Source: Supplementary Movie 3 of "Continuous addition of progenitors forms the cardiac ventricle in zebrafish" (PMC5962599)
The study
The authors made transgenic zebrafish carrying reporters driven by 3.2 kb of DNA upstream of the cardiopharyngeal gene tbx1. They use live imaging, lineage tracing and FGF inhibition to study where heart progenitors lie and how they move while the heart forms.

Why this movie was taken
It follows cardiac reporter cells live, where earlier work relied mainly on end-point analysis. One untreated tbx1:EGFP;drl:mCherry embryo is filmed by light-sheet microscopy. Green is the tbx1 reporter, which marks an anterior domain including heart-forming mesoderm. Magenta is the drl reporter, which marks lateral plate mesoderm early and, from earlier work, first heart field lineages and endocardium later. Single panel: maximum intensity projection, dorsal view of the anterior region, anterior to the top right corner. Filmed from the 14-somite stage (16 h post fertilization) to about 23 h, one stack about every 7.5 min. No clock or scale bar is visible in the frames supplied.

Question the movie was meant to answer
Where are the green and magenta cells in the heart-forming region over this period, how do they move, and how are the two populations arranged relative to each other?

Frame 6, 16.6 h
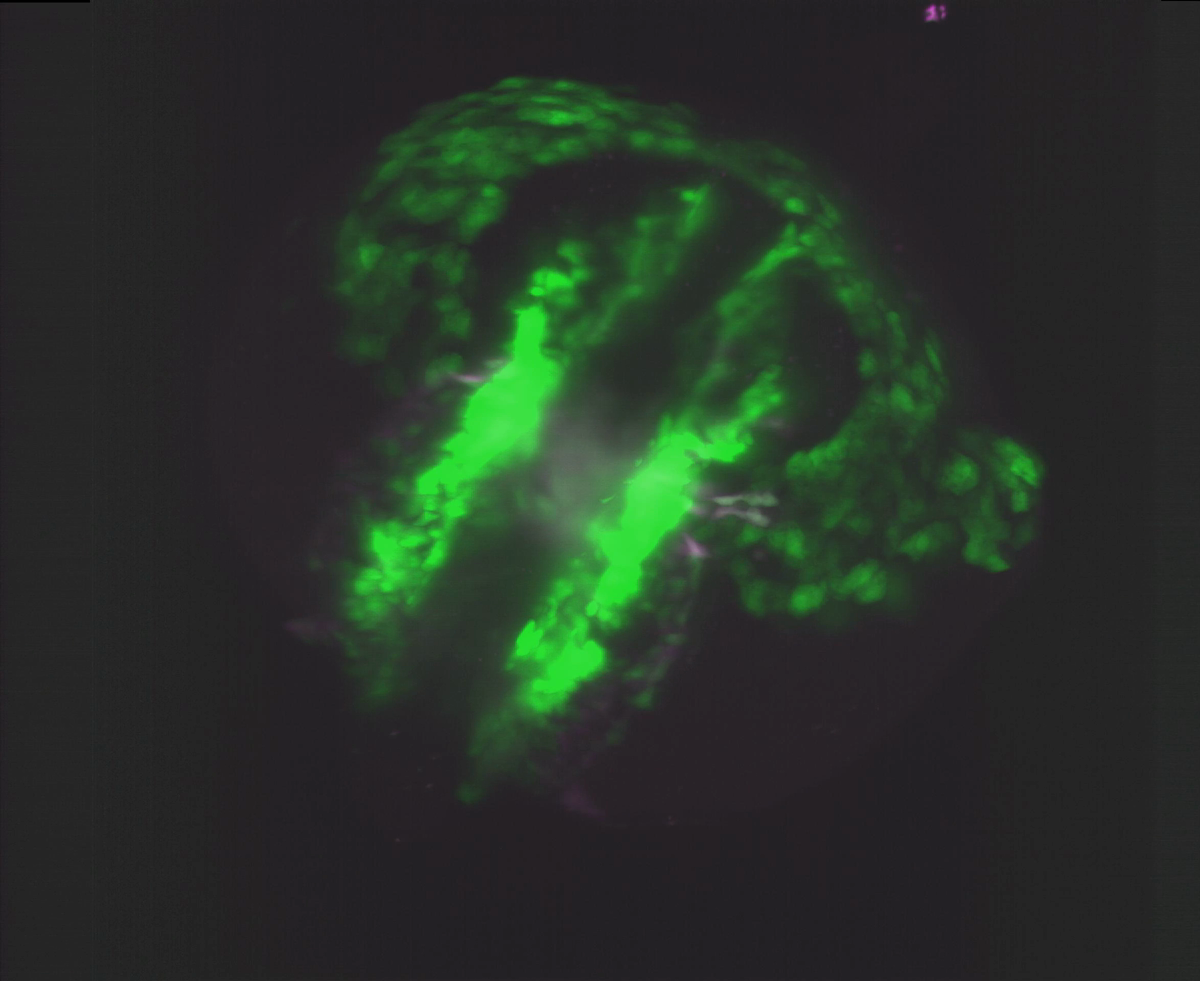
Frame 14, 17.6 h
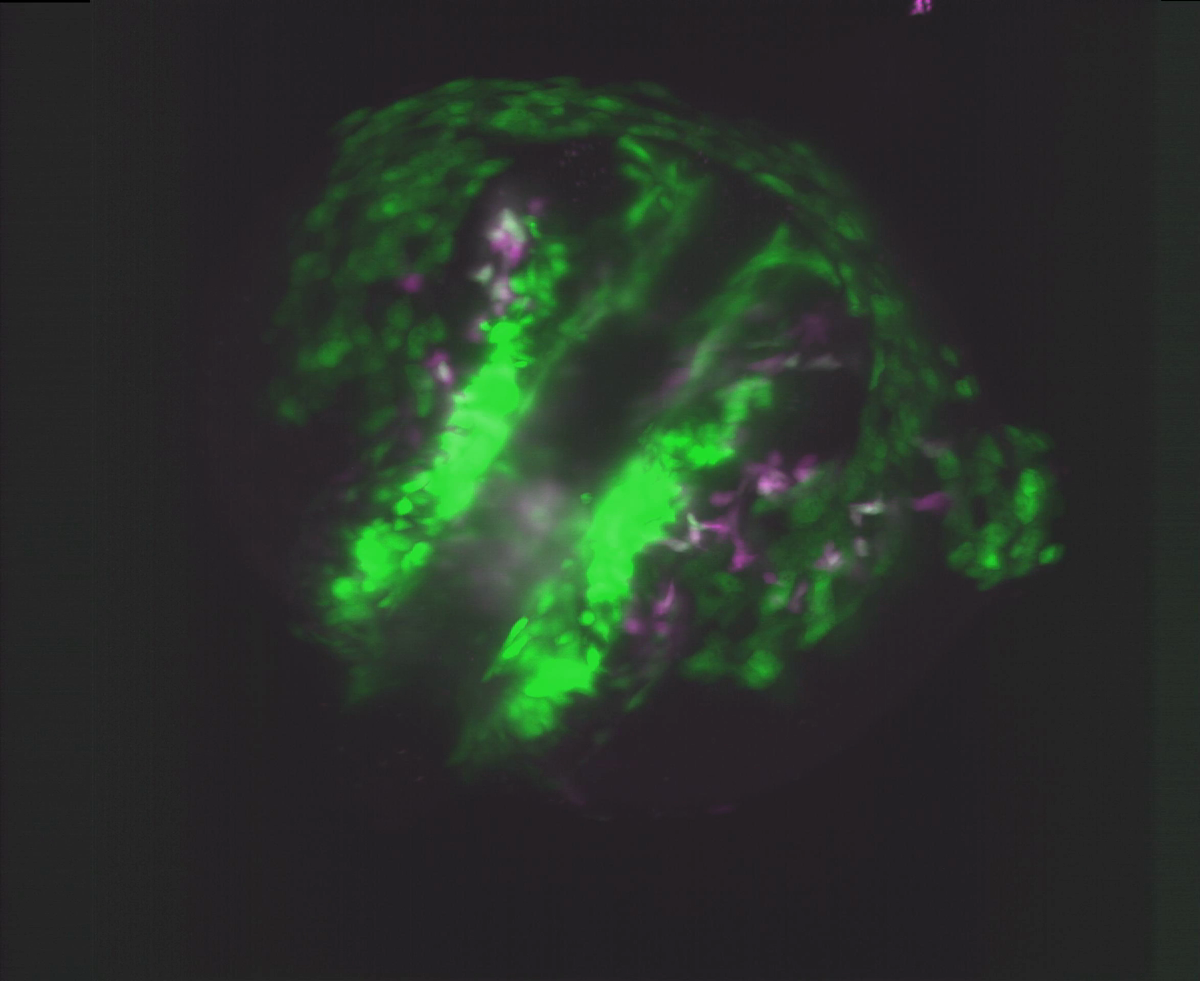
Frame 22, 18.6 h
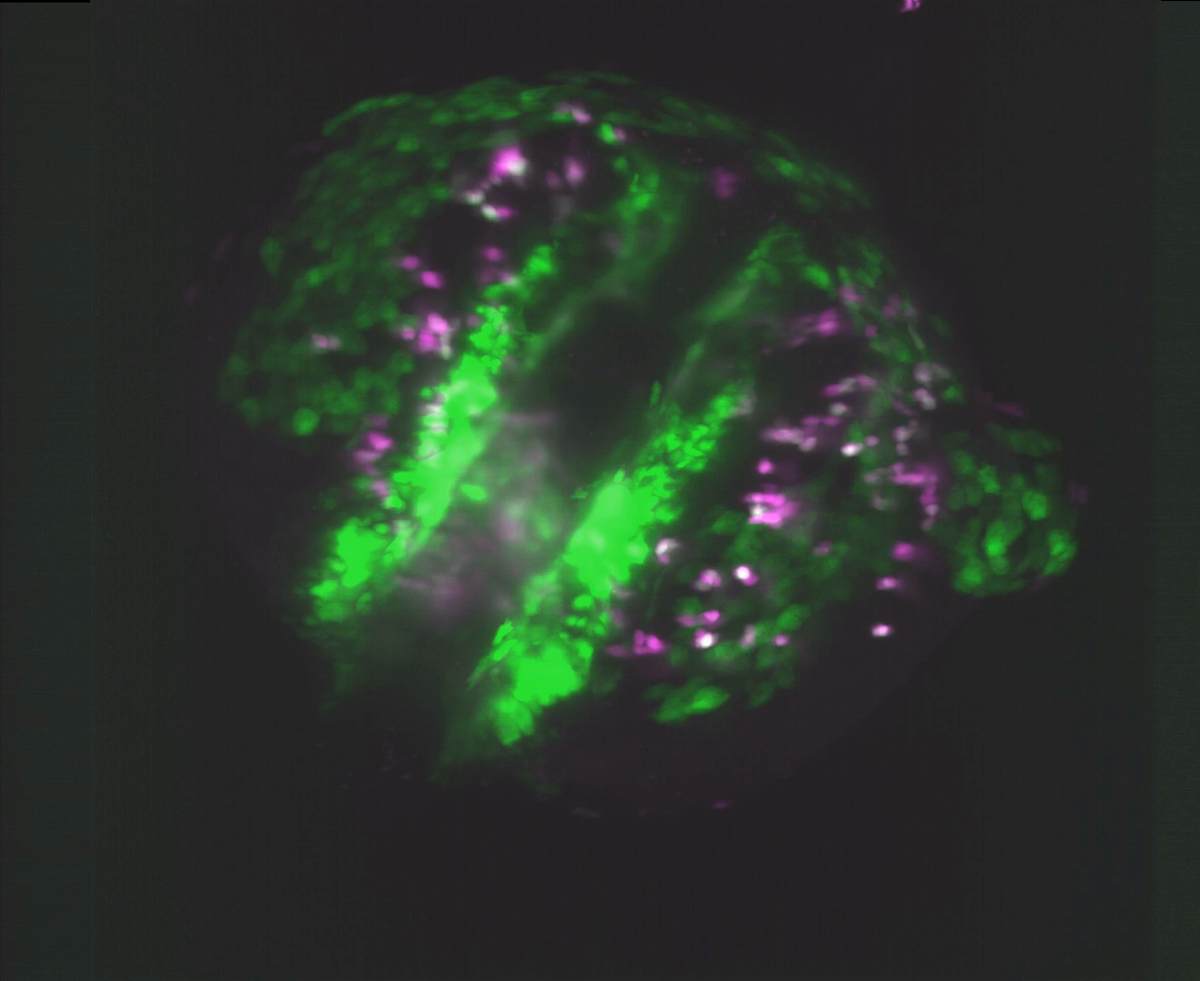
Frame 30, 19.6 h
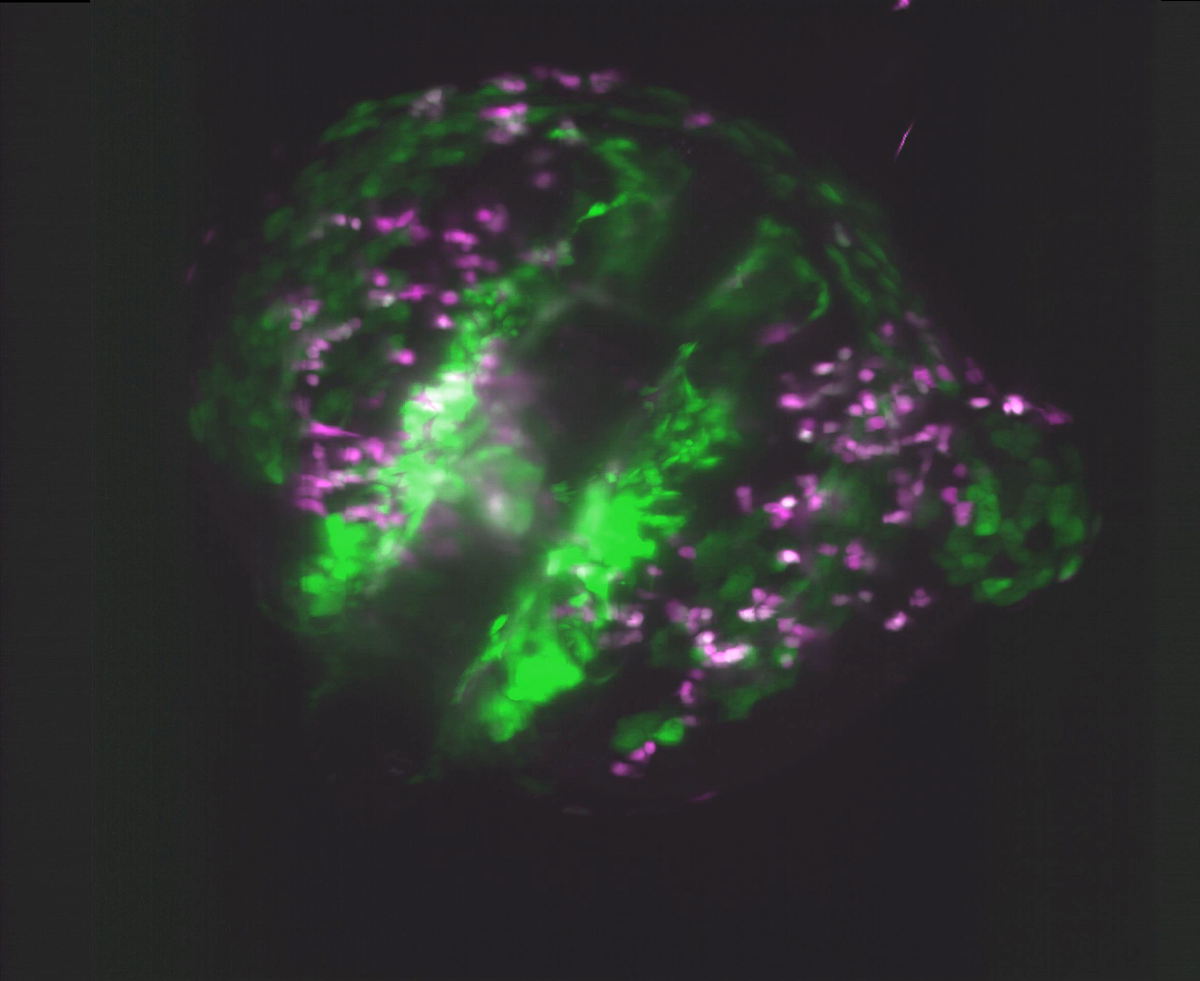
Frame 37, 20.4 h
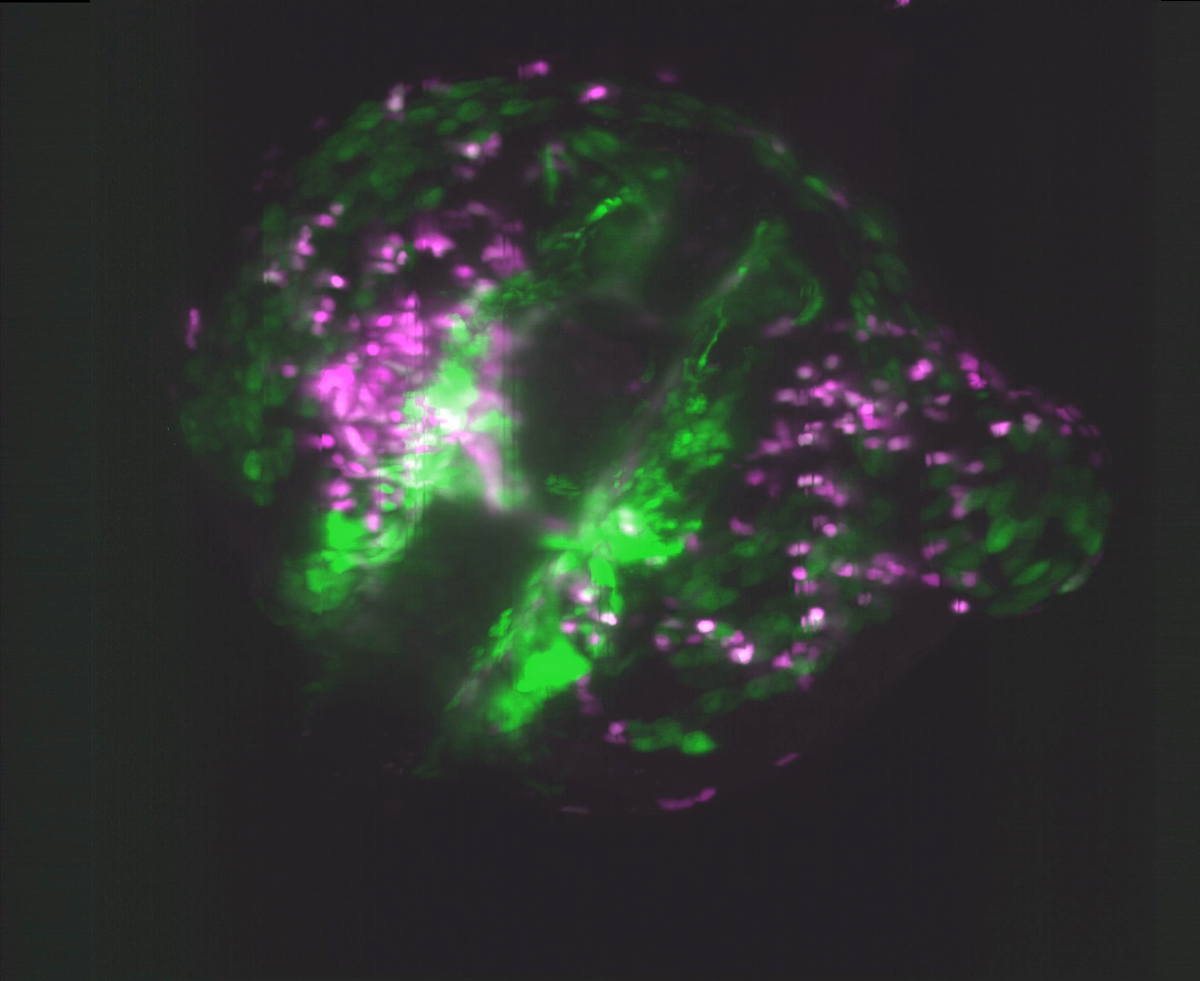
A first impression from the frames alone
Deep drl signal shifts from posterior-left to anterior-left of the lobe, possibly clockwise cone rotation. Seen: at about 18.1 to 18.9 h a broad drl patch lies posterior-left of the lobe. By 19.2 to 19.6 h it has nearly gone, while a second drl arm anterior-left of the lobe, first visible around 18.6 h, brightens and later lines up with the strand. Known: the zebrafish cardiac cone rotates clockwise in dorsal view while it moves left. Inference: seen from above, posterior to left to anterior is clockwise, so the notes' simple leftward shift may be partly rotation. One domain fading while another switches on, tilt, or covering by tbx1 tissue could look the same.

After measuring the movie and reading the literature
Early heart sheet slides left, perhaps turning
In this one zebrafish embryo the deep heart glow that seems to jump from one spot to another is a single connected sheet sliding left and forward between about 18 and 20 hours, with an image-level sign of the clockwise turning already known for the early zebrafish heart.

What cannot be settled comes first. True rotation of heart cells needs tracked nuclei, photoconversion or a southpaw-depleted embryo. None is possible on this projection of one embryo, and 0 of 3 other movies opened show drl at these stages.

The first reader saw deep drl signal posterior-left of the midline tbx1 lobe give way to an arm anterior-left of it. The change is real in the composite, but the red channel shows one continuous sheet running beneath the left tbx1 stripe, not two patches. The paper's drl-only panel at 19 hpf, Fig. 3e, shows the same sheet.

The sheet moves left and forward. The posterior-left to anterior-left ratio falls from 1.14 at frame 18 to 0.84 at frame 30 and 0.44 at frame 33, and the posterior edge retreats after frame 26. Part of that may be dimming: the most posterior sector falls from 50 to 13, while its neighbour stays bright to frame 30.

Does it also turn? In inner masks, optical flow gives 18 degrees clockwise, positive in 12 of 13 intervals, and block matching 19-23 degrees, positive in 12 or 13 of 13. Synthetic rotations and a no-rotation null were recovered; earlier frames and the whole field give little. Several results go the other way. The largest mask gives 9 degrees and the lobe-centred mask 8, in only 9 of 13 intervals. Shear equals rotation. Neighbouring red patches carry curl from -15 to +23 degrees, and the tbx1 signal shows no clockwise turn, 4 of 13. Posterior-left seeds swing clockwise about the lobe, but anterior seeds swing anticlockwise, because the lobe lags behind everything. A speed gradient, tilt or involution could therefore supply some or all of the curl. I put jogging with a real clockwise component at about 60%.

The patch-to-arm transfer is not supported: followed by flow, posterior-left material ends left of the lobe, and the anterior arm is mainly tissue already there that brightens.

The source paper describes a jogging tube; the passages read state no rotation, and Fig. 7, which uses the same reporters, was not opened. Clockwise disc rotation is established in tracked myocardium, in 8 of 8 embryos, and southpaw-dependent (PMC9492702), with faster left cells (PMC3554567). What would be new is only an earlier start, near 18 h, in a drl+ layer, and that is untested. This is an ordinary finding: known leftward movement, with possible known rotation, made to look like two patches by an overlap.

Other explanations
1. Leftward-anterior slide with a speed gradient (shear) but no real turn, about 15%. For: translation (-38,-51 px) dominates; shear equals curl; seeds from both sides swing left of the lagging lobe. Against: curl sign is constant in inner masks. A uniform slide is excluded by the zero-rotation control.
2. Tilt or ventral involution seen in projection, about 15% as main cause. For: involution is known. Not testable here.
3. One domain fades and another switches on, about 10% as main cause. For: most posterior sector dims 50 to 13; disc brightens 77 to 104; arm brightens. Against: neighbouring posterior-left sector stays bright to f30; trackable texture moves. Partial contribution likely.
4. Covering by tbx1 tissue. Explains the two-patch look, not the movement; not exclusive with the others.
5. Whole-embryo drift or rotation: whole-field rotation within 1 deg. Rejected.

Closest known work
Nearest, opened by keyword: PMC9492702 (Kidokoro 2022). Cardiac disc rotates clockwise; posterior left-right border moves from 6 to 7 to 9 o'clock in 8/8 embryos, anterior border hardly moves; shift absent in 7/9 spaw morphants. Same direction. Differs: tracked myl7 myocardial cells, imaged from 19-20 hpf; here drl, one embryo, untracked projection from about 18 h. Left as new: at most an earlier start in a drl+ layer, untested.
PMC3554567 (Lenhart 2013; opened by keyword): left cone cells faster (9.2 v 5.9 nm/s), giving cone rotation.
PMC12539208 (opened by keyword): introduction restates clockwise cone rotation during jogging at 20-24 hpf.
PMC7916704 (review, keyword read): only reference-list hits. Bussmann 2007 on endocardial morphogenesis was cited there but not found or opened.
PMC4560818: seen in search only.

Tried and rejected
Whole-embryo rotation rejected. Bright yolk-cell contamination rejected as cause (16.4 v 17.8 deg). Patch-to-arm transfer not supported. Angle change of seeds about the lobe dropped as evidence for turning, because anterior seeds swing the opposite way. A contrast between turning drl and non-turning tbx1 was dropped: green there is dominated by the left stripe. First large flow script returned nothing; rerun stops at f33.

